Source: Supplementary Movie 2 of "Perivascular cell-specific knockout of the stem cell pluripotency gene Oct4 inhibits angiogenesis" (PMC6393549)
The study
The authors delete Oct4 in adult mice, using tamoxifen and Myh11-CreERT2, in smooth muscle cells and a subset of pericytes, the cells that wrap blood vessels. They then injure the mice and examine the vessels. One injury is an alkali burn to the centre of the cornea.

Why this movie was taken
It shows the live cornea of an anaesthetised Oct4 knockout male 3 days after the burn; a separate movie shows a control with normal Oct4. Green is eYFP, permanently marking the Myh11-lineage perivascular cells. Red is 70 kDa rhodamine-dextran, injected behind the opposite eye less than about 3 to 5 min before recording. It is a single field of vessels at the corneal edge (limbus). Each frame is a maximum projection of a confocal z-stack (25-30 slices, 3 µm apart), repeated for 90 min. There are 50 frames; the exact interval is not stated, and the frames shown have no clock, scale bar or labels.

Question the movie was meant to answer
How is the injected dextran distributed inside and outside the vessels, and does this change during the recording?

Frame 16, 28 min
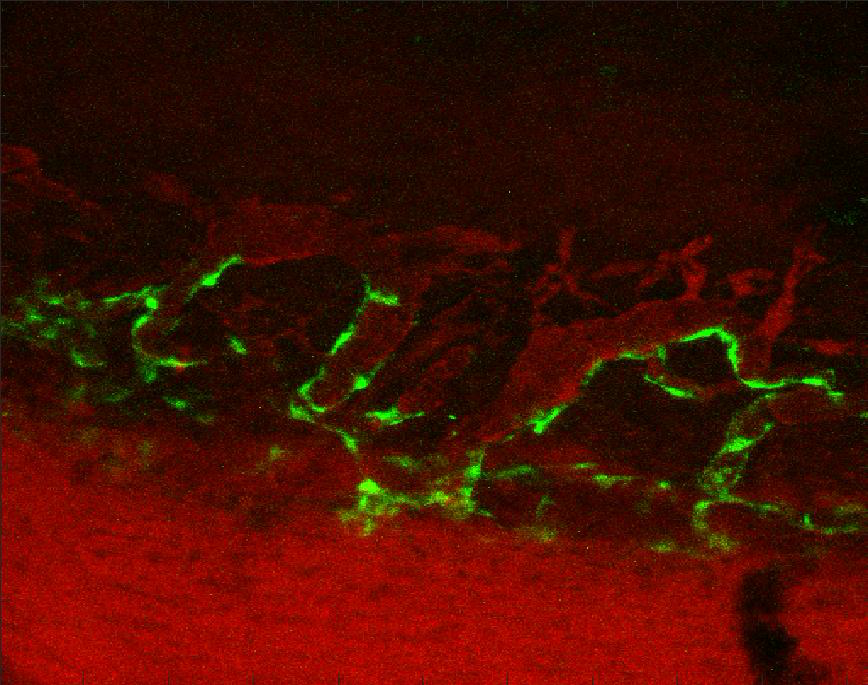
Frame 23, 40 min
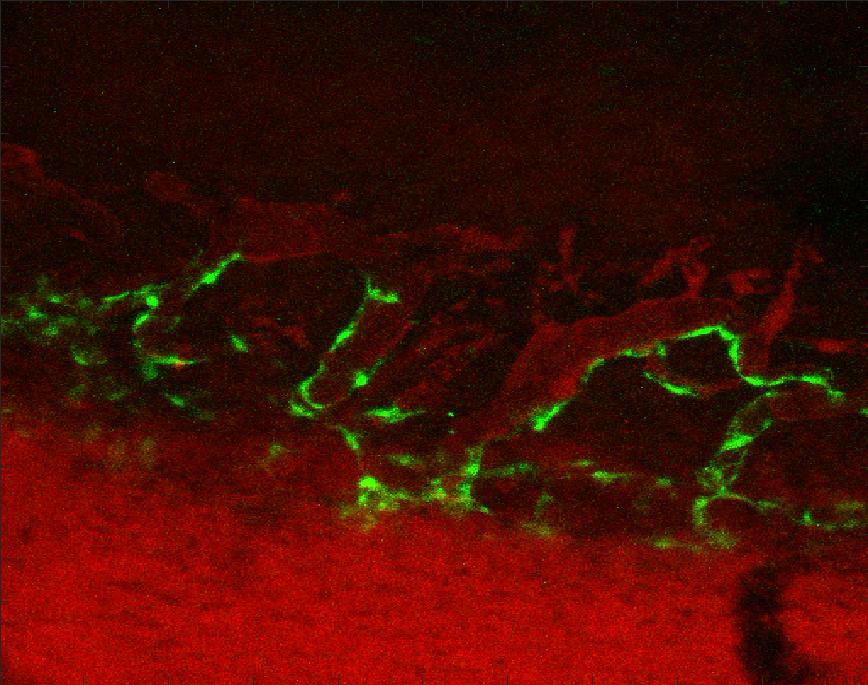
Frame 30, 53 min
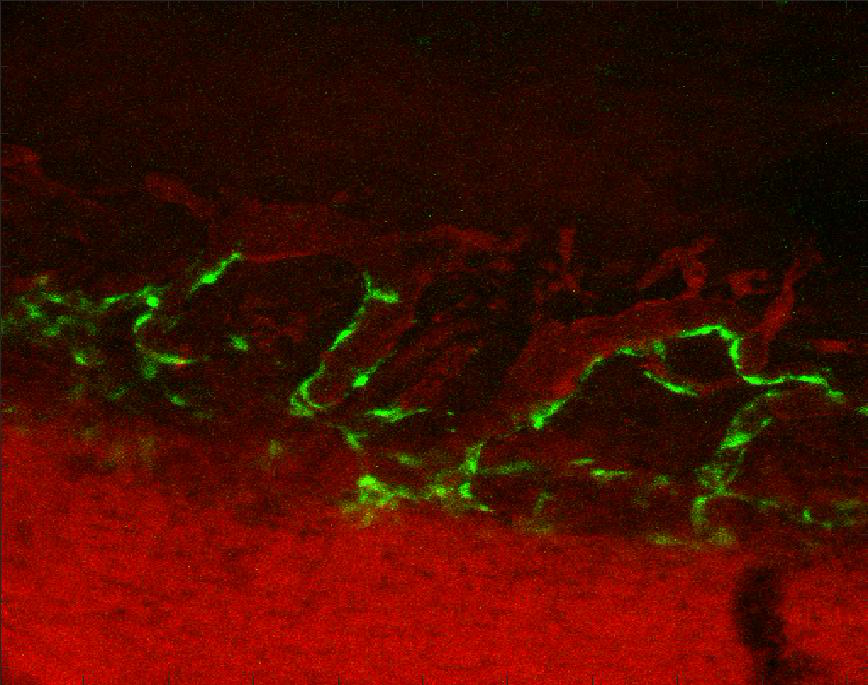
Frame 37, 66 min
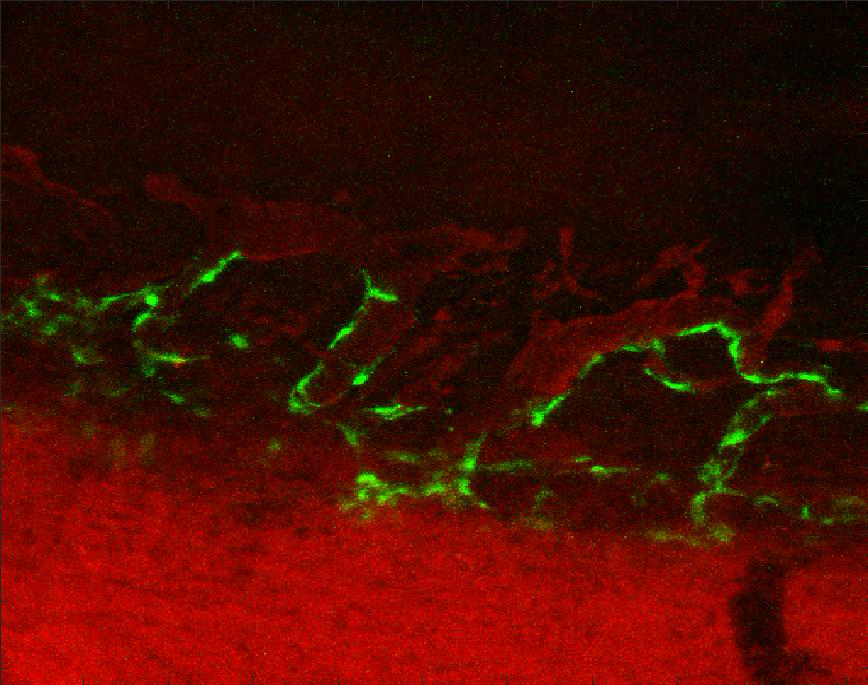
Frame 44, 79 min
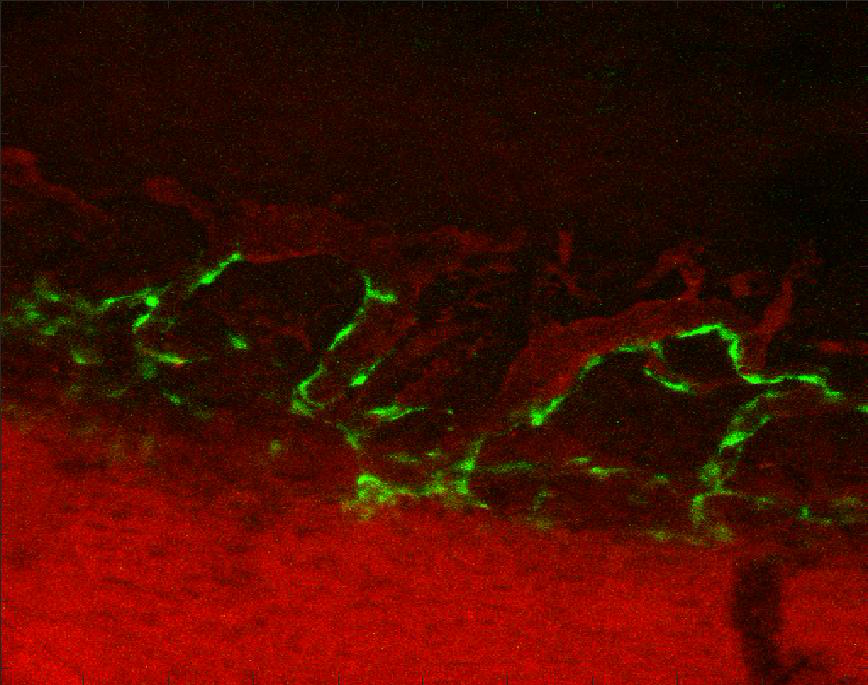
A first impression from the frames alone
Dextran persists as a stripe beside the mural-covered wall while the rest of the lumen fades. Seen: early on dextran fills this lumen fairly evenly. From about 22-28 min a brighter dextran band becomes easier to see next to the eYFP-lined wall, and it remains to 90 min while the centre and the eYFP-poor side dim. Established: well-mixed plasma dextran should fade evenly across a lumen, whereas endocytosed or matrix-trapped dextran stays in place. Inference: dextran may be held in endothelium, eYFP+ cells or the basement membrane. That would be leak arrested at the wall, which would not form the diffuse halo the notes looked for. A red-cell-poor plasma stream or a deeper part of the vessel in the projection could look the same.

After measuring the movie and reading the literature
Bright vessel-edge stripe is there from the start
The bright dye stripe along this vessel's wall is real, but it is already there in the first frame, does not outlast the dye in the middle of the vessel in any of the three stretches measured beside labelled wall cells, and is also seen where no labelled cells sit; its cause cannot be settled from this movie.

What cannot be tested comes first. Telling a plasma layer from dextran bound in the wall needs single z-slices, a red-cell label or a late second tracer, and none exists for this movie. The cause below is inference.

The stripe is real. In three of three stretches beside eYFP cells, a red band lies 3-10 px lumen-ward of the green peak. It is not bleed-through.

It does not appear at 22-28 min. All three stretches have it in frame 1, at 1.9-2.4 times the background-subtracted lumen. Nor does it outlast the lumen over the whole movie in any of the three: relative to lumen the band kept 1.00, 0.78 and 0.79 of its starting contrast. In the lower-left stretch alone contrast rises mid-movie before returning, which probably gave the impression of a stripe emerging. A synthetic fixed band run through the same code shows that full retention would have been detected in the middle and right stretches, but not in the lower-left one.

One result goes against calling this ordinary. On a second wide vessel, a wall with green at background carries a sharp band, and in two of three stretches it loses much less than its lumen (0.86 against 0.52; 0.91 against 0.59), exceeding even the synthetic fixed band. So the described pattern exists, but not where eYFP cells sit. That speaks against eYFP+ cells as the store. It does not exclude endothelium, matrix or unlabelled mural cells, since the paper reports eYFP-negative NG2+ cells on distal knockout vessels. Focus change or vessel rotation could also contribute; drift and narrowing were measured.

I favour, at about 55%, a dextran-rich, red-cell-poor plasma margin mixed with vessel shape in the projection. The band is also on the opposite wall of the right stretch, and thin sprouts are brighter than the wide lumen. A wall-side plasma layer is well described, though thinner. Wall-bound polymer has been seen in another model, and wall retention keeps about 25%.

In the control movie, two vessels measured at eYFP-covered walls show little band (1.04-1.14). With one animal per genotype this says nothing about Oct4.

The paper measures only dextran in tissue zones. Fig. 4, the supplements and the review file contain no wall signal.

Verdict: a real band, present from the start, not shown to be retained beside mural cells. Low interest, with one untested lead on an eYFP-negative wall.

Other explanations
1. Dextran in endothelium, glycocalyx or basement membrane: about 25%. For: L2 and L3 (2 of 3 eYFP-negative stretches) lose less than lumen and gain contrast. Against: band present in frame 1, B and C fade faster than lumen, L1 tracks lumen.
2. Focus change, narrowing or rotation as sole cause of the changing contrast: about 12%. For: measured drift and narrowing. Against: band itself is present in frame 1. Not separable without z-slices.
3. Dextran held by mural cells: about 5%. Against for eYFP+ cells: 0 of 3 eYFP stretches outlast the lumen, and the two that do are eYFP-negative. But eYFP-negative does not mean free of mural cells: the paper shows eYFP-/NG2+ cells on distal knockout vessels at day 5 (Supplementary Fig. 5 legend).
4. Noise, compression or bleed-through only: about 3%. Artefacts overlie bright green cells, but the band is offset from them and appears where green is at background.
A thicker or junctional part of the vessel is included in the 55% and may dominate in A.

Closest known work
PMC5864934 (opened, passages): red-cell-poor layer along walls of about 35 um rat cremaster arterioles, 1.5-2.25 um. Same: wall-side plasma layer in vivo. Differs: no dextran, no injured cornea, thinner layer.
PMC9870981 (opened, passages): 130 kDa FITC-starch seen on the inner vessel wall in some mouse groups, with 40 kDa rhodamine-dextran for leak. Same: polymer at the inner wall; supports the wall-binding rival. Differs: tracer and haemorrhage model.
PMC6393549 (opened): same movie, tissue leak only.
Left as new: only the rising edge contrast on one eYFP-negative wall (2 of 3 stretches), cause unknown. Searches for wall or mural retention of 70 kDa dextran found no match; the search covers titles and abstracts only.

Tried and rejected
Late/early ratio map: dominated by edge movement, replaced by peak-following profiles. Profiles on the oblique tube and small right-hand vessel were misplaced and are not used, nor is the failed far-wall fit for B f16-20. Lumen texture as a flow test: negative control failed. My first report relied on arithmetic for the fixed-band comparison; it was replaced by a synthetic band run through the same measurement. That showed A cannot discriminate and that L2-L3 go against a simple plasma margin, so I lowered the main explanation from 65% to 55%.

